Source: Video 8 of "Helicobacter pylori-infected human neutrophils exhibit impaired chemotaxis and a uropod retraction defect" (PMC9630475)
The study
The authors infect human blood neutrophils (PMNs) with the bacterium Helicobacter pylori and test how the cells migrate in chemoattractant gradients, with and without drugs acting on the contractile machinery.

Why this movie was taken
It belongs to a set comparing uninfected and infected neutrophils given either Blebbistatin (myosin II inhibitor) or Y-27632 (ROCK inhibitor). By file number and the supplement list, this one shows infected neutrophils, 4 h after infection (5 bacteria per cell), treated with 15 µM Y-27632; no label in the frames confirms this. Live imaging in an EZ-TAXIScan chamber, transmitted light, no fluorescent marker, single panel. Cells were loaded in the top chamber and fMLF (1 µl of 1 µM) was injected into the bottom chamber, so the attractant increases downwards. Three images per minute (20 s apart) for 60 min, 181 frames. No printed clock or scale bar. The paper does not identify the large dark shapes at top and bottom.

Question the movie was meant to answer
How do infected, Y-27632-treated neutrophils move and what shape do they take in an fMLF gradient?

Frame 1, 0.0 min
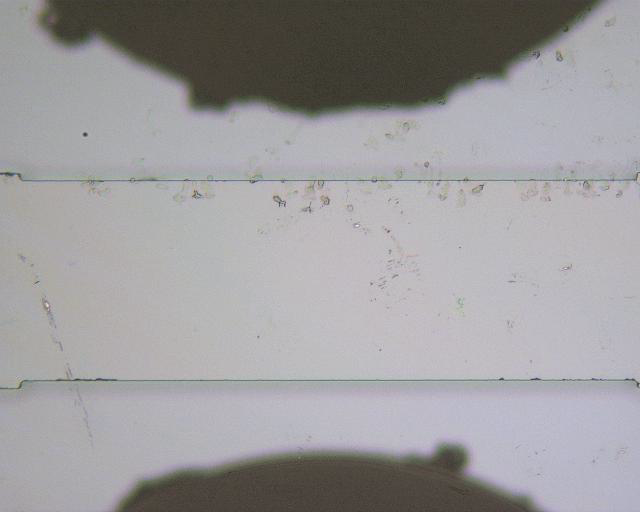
Human neutrophils lie along the loading-side lip of a shallow terrace, and fMLF should rise across it toward the opposite chamber. A neutrophil normally reads such a gradient with formyl peptide receptors. Gi signalling through Rac and Arp2/3 builds an actin-rich front facing the source, while RhoA and ROCK activate myosin II at the back and sides, squeezing the body forward, detaching the rear (uropod) and suppressing extra fronts. By the file order, these cells carry *H. pylori* and Y-27632, so ROCK should be inhibited. The test is whether they can still sense direction, and whether they can keep a compact shape and pull in their tails without full contractility.

At this moment the population is at the start of its run. Most cells cluster at the lip, and many already sit about a cell length or so inside the terrace, some rounded and others elongated or irregular. Their pale, low-contrast bodies suggest that they are flattened, probably by adhesion and the shallow gap. Very few cell-like bodies lie farther in, where most marks look like debris or scratches, and the attractant-side edge has no clear cells. One frame cannot show whether the cells entered by chemotaxis or were carried in during loading, and bacteria cannot be resolved.

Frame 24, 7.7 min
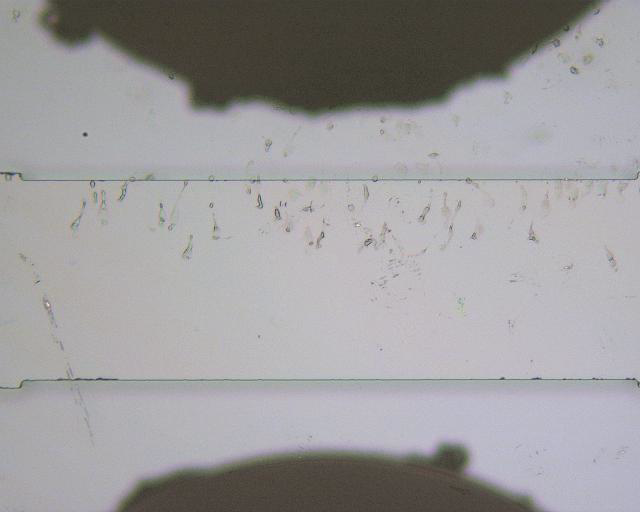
The neutrophils are now crawling up the presumed fMLF gradient. They leave the lip mostly as compact bodies in the first minutes, and by 7.7 min the two leaders have crossed about two-fifths of the terrace. Nearly all point toward the attractant, while some round cells stay at the lip, so active chemotaxis explains this better than bulk flow. Receptor sensing and Rac/Arp2/3-driven protrusion therefore probably still work.

The rear looks like the weak point. From about 3 min, many cells become teardrops or tadpoles, with a broader front and a thin tail trailing toward the lip. One near the lip keeps its tail end anchored there through 7.7 min while its body lies farther in. Weak actomyosin contraction would do this, because the front advances before the uropod can break its adhesions. Human monocytes given Y-27632 also grow elongated trailing ends while still navigating toward a formyl peptide [PMC4848558]. Infection-altered adhesion could contribute, and this movie alone cannot separate the two.

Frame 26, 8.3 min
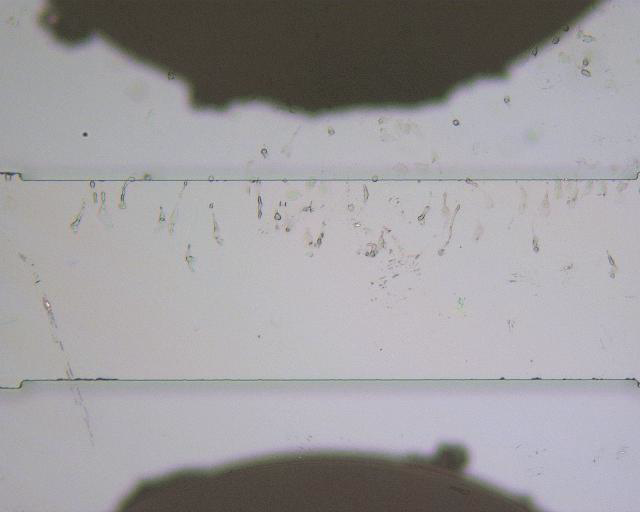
Several neutrophils keep moving up the presumed fMLF gradient, but front and rear are not advancing equally in every cell. In these 40 s, the leaders nearest the two sides move on by roughly a twentieth of the terrace, bodies first with tails behind. Another cell near the lip stretches because its front extends while its rear hardly moves, and a second holds its end near the lip as its body goes deeper. The longest mid-terrace cell stays drawn out, with both ends shifting only slightly.

This fits protrusion outrunning rear release, as expected if ROCK cannot fully activate myosin II, and the leaders show that a tail slows but need not stop a cell. Not every cell is stretched: one elongated neighbour rounds up and stalls, and another changes shape with little net advance. Shape recovery is therefore still possible, perhaps through residual contractility, membrane tension or local loss of adhesion, which these frames cannot distinguish.

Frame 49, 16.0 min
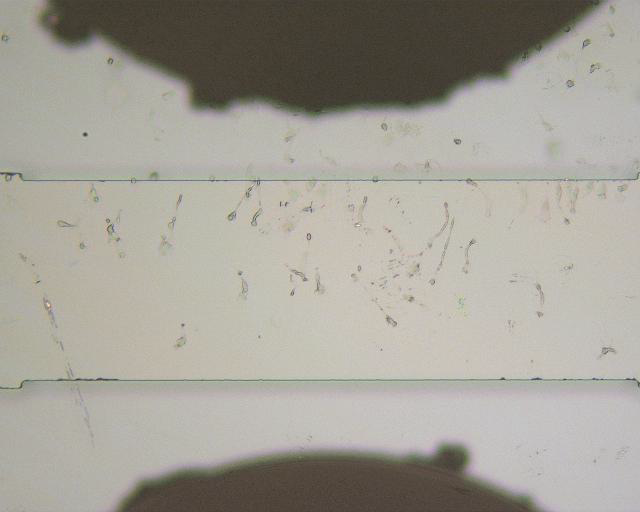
The neutrophils keep climbing toward the fMLF side, and their speeds now spread widely. The two leading cells cross about two-fifths of the terrace in 7.7 min, yet none has clearly reached the far edge. Gradient sensing and frontal protrusion therefore still carry cells a long way.

Rear retraction looks slow and episodic rather than absent. The leader nearest the right side, and the neighbour behind it, go from stretched to compact around 11-12 min, then lengthen again while still advancing. The longest cell stays drawn out until the neck behind its round front thins. By 15.0-15.7 min a clear gap opens between that front and the stretched body, so the front probably pinches off because protrusion keeps pulling on a rear that will not let go. Beside it, a compact cell stalls for about 3 min, then sends a thin front up-gradient from a body that hardly moves.

Residual myosin activity or adhesion turnover probably frees some rears, while others stay stuck and hold back the body. Near the lip, more tailed cells are entering the terrace.

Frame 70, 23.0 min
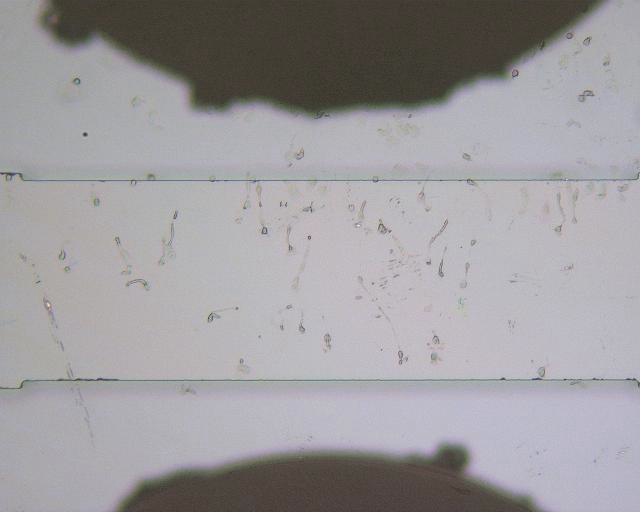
The neutrophils can complete the climb: the two leaders slip past the attractant-side edge at about 19-21 min, then linger just beyond it. There the gap deepens and the fMLF gradient probably flattens, so they may lose both directional cue and confinement.

The cell behind the right-hand leader shows how the rear keeps up. It stretches, shortens into a compact body, regrows a tail by 19.3 min, and is round again at 20.7 min, advancing to the edge by 23 min. Rear release thus still works repeatedly, probably through residual myosin activity, adhesion turnover or elastic recoil.

Other cells fail at this step. A round mid-terrace cell keeps its rear in place while its front extends about a quarter of the terrace. The front piece that came away from the longest cell creeps on by about an eighth of the terrace as a small round body, while the remainder draws in its rear and forms a new broad front toward fMLF, so both parts stay active. In cut human leukocytes only the part with the nucleus keeps crawling normally [PMC4552846], but the nucleus cannot be placed here. Elsewhere, an arched cell and one with a sideways tail lie across the gradient, suggesting looser alignment in a minority.

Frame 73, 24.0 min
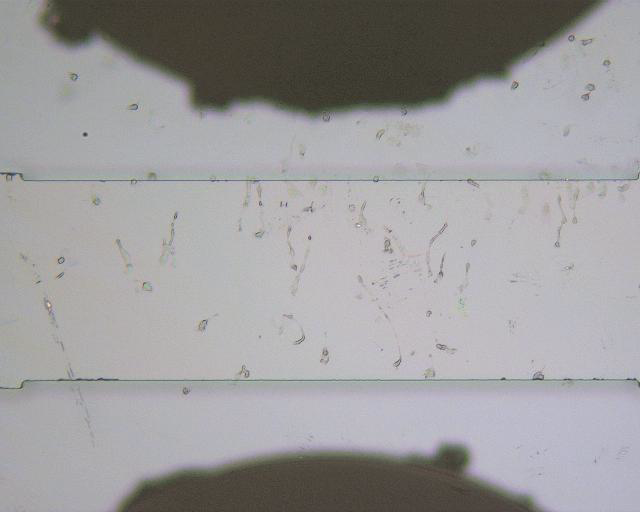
The neutrophils are still chemotaxing, and tail release here can be quick as well as slow. The arched cell gathers into a compact body within the minute, while the cell with the sideways tail shortens most of that tail as its body shifts slightly up-gradient. A stretched rear can therefore recover in under a minute once its hold gives way, probably through elastic recoil plus residual contraction. The lapse in alignment looks transient for these two.

Elsewhere the rear stays fixed. A tailed cell in the loading-side half extends its front by about a tenth of the terrace with its rear in place, and the cell trailing the longest thin process, roughly two-fifths of the terrace, barely gains ground. Of two neighbours near the attractant side, one reaches the edge while the other turns across the gradient; another cell nearby bends into an arc. Protrusion is thus outpacing rear release cell by cell, consistent with local adhesion differences under weakened ROCK signalling.

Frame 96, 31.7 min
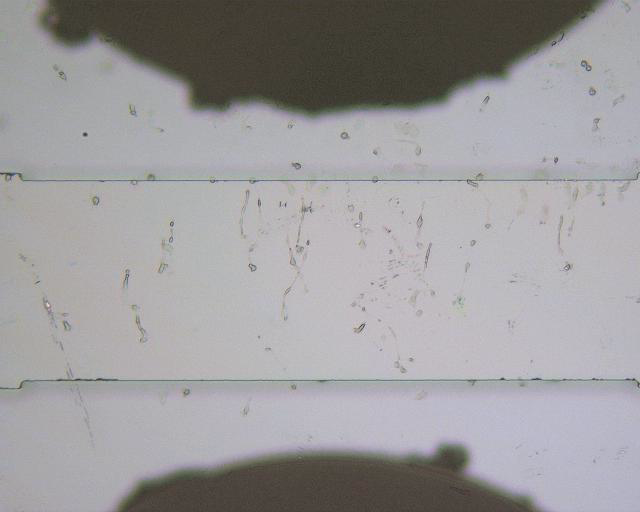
The neutrophils nearest the attractant finish their climb, with several slipping past the far edge by 31.7 min, so direction sensing holds half an hour into the gradient. The cell last seen bent into an arc gathers into a compact body by 26.7 min, leaves faint material behind (probably adherent tail membrane) and crosses by the end. Its misalignment was therefore transient.

Tail release still separates the fast cells from the slow. A fairly compact mid-terrace cell gains about two-fifths of the terrace in 7.7 min. Near the lip, a newcomer draws its tail across the edge after its body has entered, and another lies sideways at 28 min, then rounds up and advances. In contrast, two long neighbours cross over each other because their fronts extend while their rears stay put. The cell with the longest tail barely moves as that tail thins, looks beaded and partly fades. Its adhesions probably outlast weakened contraction, though infection could also contribute.

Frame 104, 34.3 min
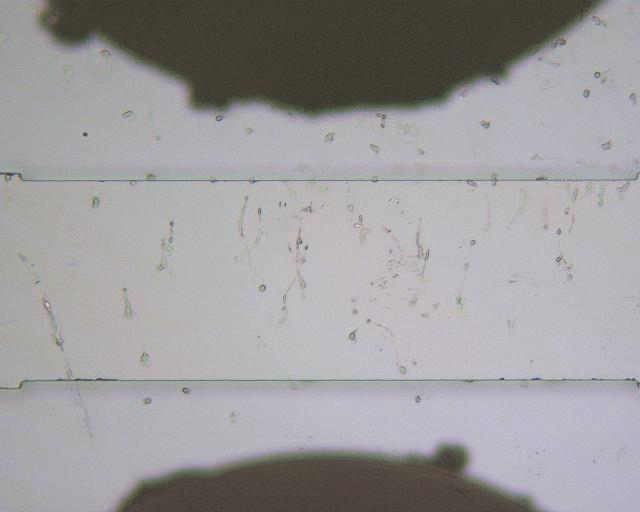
The neutrophils are still climbing, and several now bring up their rears together with their bodies. Near the side farthest left along the terrace, a stretched cell closes on the attractant edge by gathering into a compact body within about a minute and then creeping on. A mid-terrace cell gains about a tenth of the terrace as a round body, leaving only a faint thread behind. One of the crossed pair also moves its body up-gradient along its neighbour. Rear recovery thus remains common past half an hour, which argues against progressive exhaustion of whatever contraction or recoil is left.

Retention persists in others. A spindle-shaped cell pushes its body onto a neighbour while its tail still reaches back toward the lip, and the cell near the far edge barely advances, with a thin, curved, beaded strand behind it. These strands are probably adherent membrane being drawn out or shed. In the loading chamber, cells shift without a consistent direction, probably because they lack confinement and a steep gradient there.

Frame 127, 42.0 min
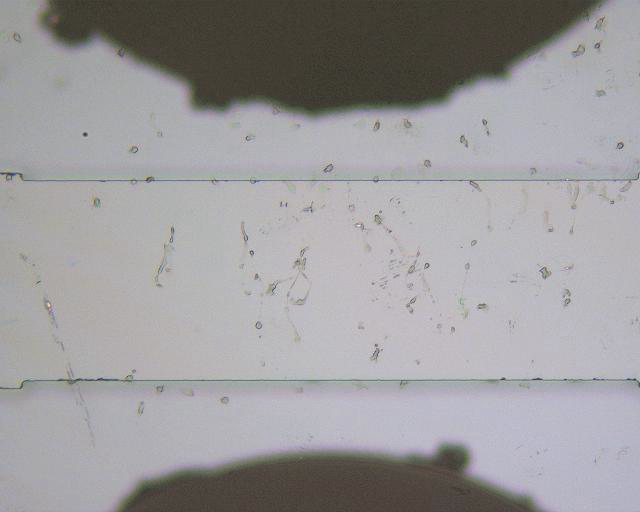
Rear retention, more than loss of direction sensing, still seems to set how far each neutrophil gets. Recruitment continues: a neutrophil at the lip at 34.3 min stays largely compact and climbs nearly two-thirds of the terrace in 7.7 min. A second entrant covers about half. Protrusion and some rear release therefore remain effective in newly entering cells.

Near the attractant edge, one cell slips across by 38 min. A tailed neighbour advances about a third of the terrace, stretching by 38.7-39.3 min and shortening by 40.7 min as it nears the edge. A stretched cell farther back draws its rear forward from about 36 min and is compact by 40 min. The cell with the long beaded strand instead loses ground: between 37 and 41 min its body is drawn back from the far edge by about a seventh of the terrace while the rear end comes forward by about as much, until the two meet. The strand was therefore probably still continuous and under tension, shortening by elastic recoil or residual contraction once the front lost its hold.

Other cells remain drawn out. One keeps its bulk at the lip while a thin process with a small knob reaches about a quarter of the terrace. Around the crossed pair, neighbours become a branched, looped tangle, and one thin front gains only about a tenth. Weak ROCK signalling could leave tails adherent and extra protrusions unsuppressed, but cell-cell contact could also produce this geometry.

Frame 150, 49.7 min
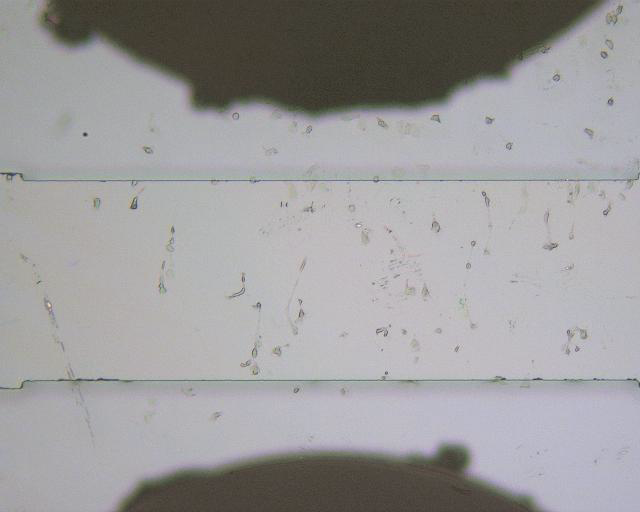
The neutrophils still sense direction, and one near the attractant side shows the rear lagging the front by minutes. This is the stretched cell that had drawn up its rear by 40 min. Its front shoots ahead again from about 43 min while its rear holds, so by 46 min the body is a dumbbell nearly a quarter of the terrace long. The rear then follows and the cell roughly halves its length by 49.7 min. One cell can thus fail and recover repeatedly, so its adhesion probably yields gradually, by residual contraction or elastic tension.

The branched, looped tangle opens by about 45 min and resolves into separate bodies, one still trailing a long thin tail. It was therefore more likely overlapping cells than one cell with unsuppressed extra fronts.

Recruitment continues: one newcomer leaves the lip at about 47 min and crosses about a fifth of the terrace in under 3 min as a compact body. Another travels along a stretched cell and stops at its tip. The lip cell with the knobbed process extends its front by about a tenth, and its bulk, long anchored, now slides off the lip by about a twentieth. Another long, beaded cell stays put. Release remains cell-specific.

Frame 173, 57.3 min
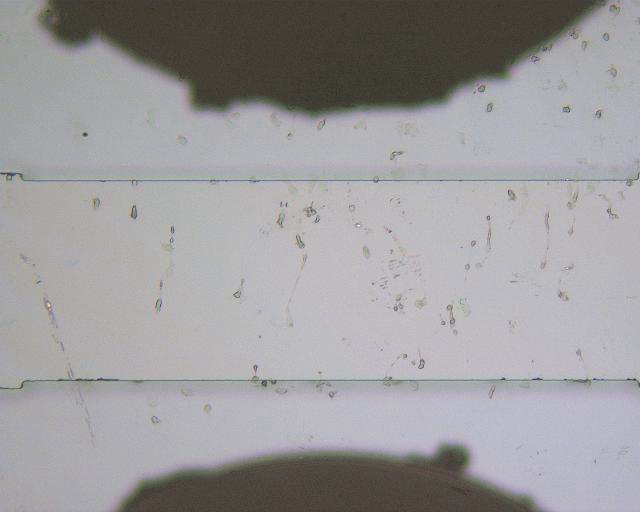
The neutrophils still chemotax nearly an hour into the run, and long-held rears can still let go. The tailed cell of the group near the attractant edge, spanning about a quarter of the terrace at 49.7 min, draws its rear forward slowly, then about twice as fast after 54.7 min, ending compact at the edge. The cell that had been anchored at the lip moves its rear forward by about an eighth of the terrace while its front gains rather less. Such late recovery fits adhesions yielding gradually to residual contraction or elastic tension.

The cell that had stopped at a stretched neighbour's tip leaves it at about 52 min and gains about a quarter of the terrace, so that stop was temporary; the neighbour stays drawn out. Another, lying alongside a second long-tailed cell, moves off and reaches the far edge by about 57 min. A compact cell crosses about two-fifths of the terrace, and several newcomers enter from about 53 min. Near the far edge, a pair of cells leaves the terrace, with one thin tail still reaching back. Delayed rear release, more than lost direction sensing, therefore remains the main defect visible here.

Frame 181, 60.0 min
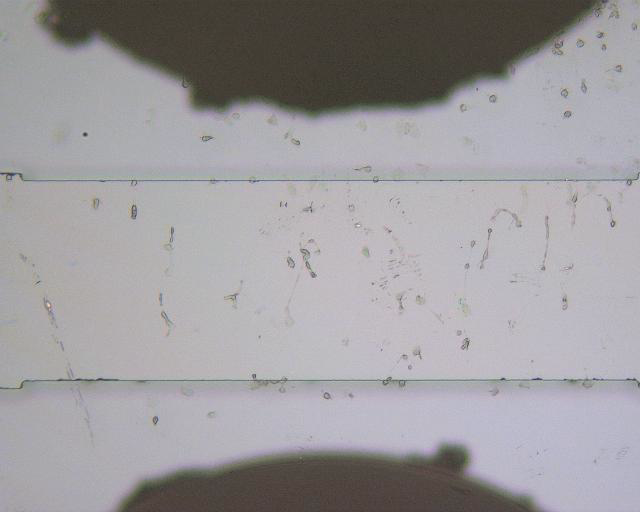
The neutrophils end the hour still climbing the presumed fMLF gradient. A group of newcomers below the lip advances about a fifth of the terrace in 2.7 min, stretching and overlapping on the way and ending as shorter bodies. Rear release also persists: the thin tail left behind by a cell at the far edge is withdrawn.

Shape control remains the weak point. One compact cell near the lip lengthens from about 58 min into an arch whose two arms both keep extending up-gradient, each by about a twentieth of the terrace from 58.3 min. That favours two competing fronts, as weak ROCK signalling would allow, over a single front bending away from a stuck rear. The tailed mid-terrace cell spreads sideways with little advance, and the long cell near the lip on the right hardly changes.

Overall, direction sensing and protrusion survive while rear release and compactness vary from cell to cell. In the companion recordings, infected cells without drug and uninfected cells with Y-27632 stay more compact and cross sooner, so the defect here probably comes from infection and ROCK inhibition together rather than from the drug alone.

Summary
Neutrophils normally climb fMLF by coupling an actin-driven front, set by formyl peptide receptors, Rac and Arp2/3, to a rear squeezed and released by RhoA, ROCK and myosin II. Here the front kept working while the rear became unreliable. Cells clustered at the loading-side lip at 0 min and left it mostly as compact bodies. From about 3 min many trailed thin tails. By 16 min leaders were well across while others lay stretched, and the longest cell seemed to lose its front, which pinched off and crept on alone. The first two cells crossed at about 19-21 min. Some rears let go within a minute (23-24 min), whereas others stayed fixed for many minutes as fronts advanced. By 31.7 min more cells had crossed. Between 37 and 41 min one cell with a long beaded strand was drawn back from the far edge until front and rear met, and by 42 min neighbours had formed a looped tangle that opened by about 45 min. One long-held tail came forward by 57.3 min. New cells still entered near the end, and at 60 min compact, stretched and arched cells coexisted. Residual contraction, adhesion turnover or elastic recoil probably freed the rears that recovered.

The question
Presumably infected, Y-27632-treated neutrophils still migrate directionally toward fMLF, but at very uneven speeds. The leaders cover about a twentieth of the terrace per minute and one later entrant nearly two-thirds in 7.7 min, while some cells hardly move. Many alternate between compact and teardrop, tadpole or long-tailed shapes, and some stay stretched with their rears held. The frames at 16.0, 31.7, 42.0 and 60.0 min show this mix, and those from 31.7 min onward show cells beyond the far edge.

The companion 4 h recordings help with the cause. Between about 8 and 32 min, roughly a third or more of the outlined objects here span over 15% of the terrace, against about 8-17% for infected cells without drug and 11-13% for uninfected cells with Y-27632. At 16 min the typical front is about two-fifths across here and beyond half in both companions. The drug alone or infection alone therefore gives a milder change, and the long tails probably need both. In human monocytes, Y-27632 also lengthens trailing ends without spoiling speed or navigation toward a formyl peptide [PMC4848558]. The answer is only partial: there is one recording per condition, the treatment is unlabelled, touching cells can merge in the counts, and nothing reports ROCK or myosin activity.

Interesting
First, rear release varies widely between neighbours and within one cell over time; one cell stretched, compacted by 40 min, stretched again by 46 min and then recovered. This could reflect differences in bacterial load, integrin adhesion or residual myosin activity. I am confident of the variation but not its cause. Labelled bacteria, a myosin light-chain phosphorylation stain and integrin blockade would test it.

Second, stretched cells may come apart. A front seems to separate from its body at about 15-16 min and both parts stay active, and a cell at 26.7 min leaves faint material that stays behind after it crosses. Neutrophils elsewhere shed detached uropod membrane as trails [PMC7806483]. Yet one long beaded strand drew back together by 41 min, so beading alone does not mean a tail has been shed. Confidence is moderate for separation and deposition and low for identity, because debris marks the terrace and thin necks may be too faint to see. Membrane and nuclear dyes at high resolution would help.

Third, a few cells travel along or gather at stretched neighbours (34.3, 42.0 and 49.7 min). They may use contact guidance or a local relay such as LTB4, but chance overlap in a narrow path is equally plausible. Confidence is low. Tracking against randomised positions, with and without LTB4 receptor blockade, would separate these.

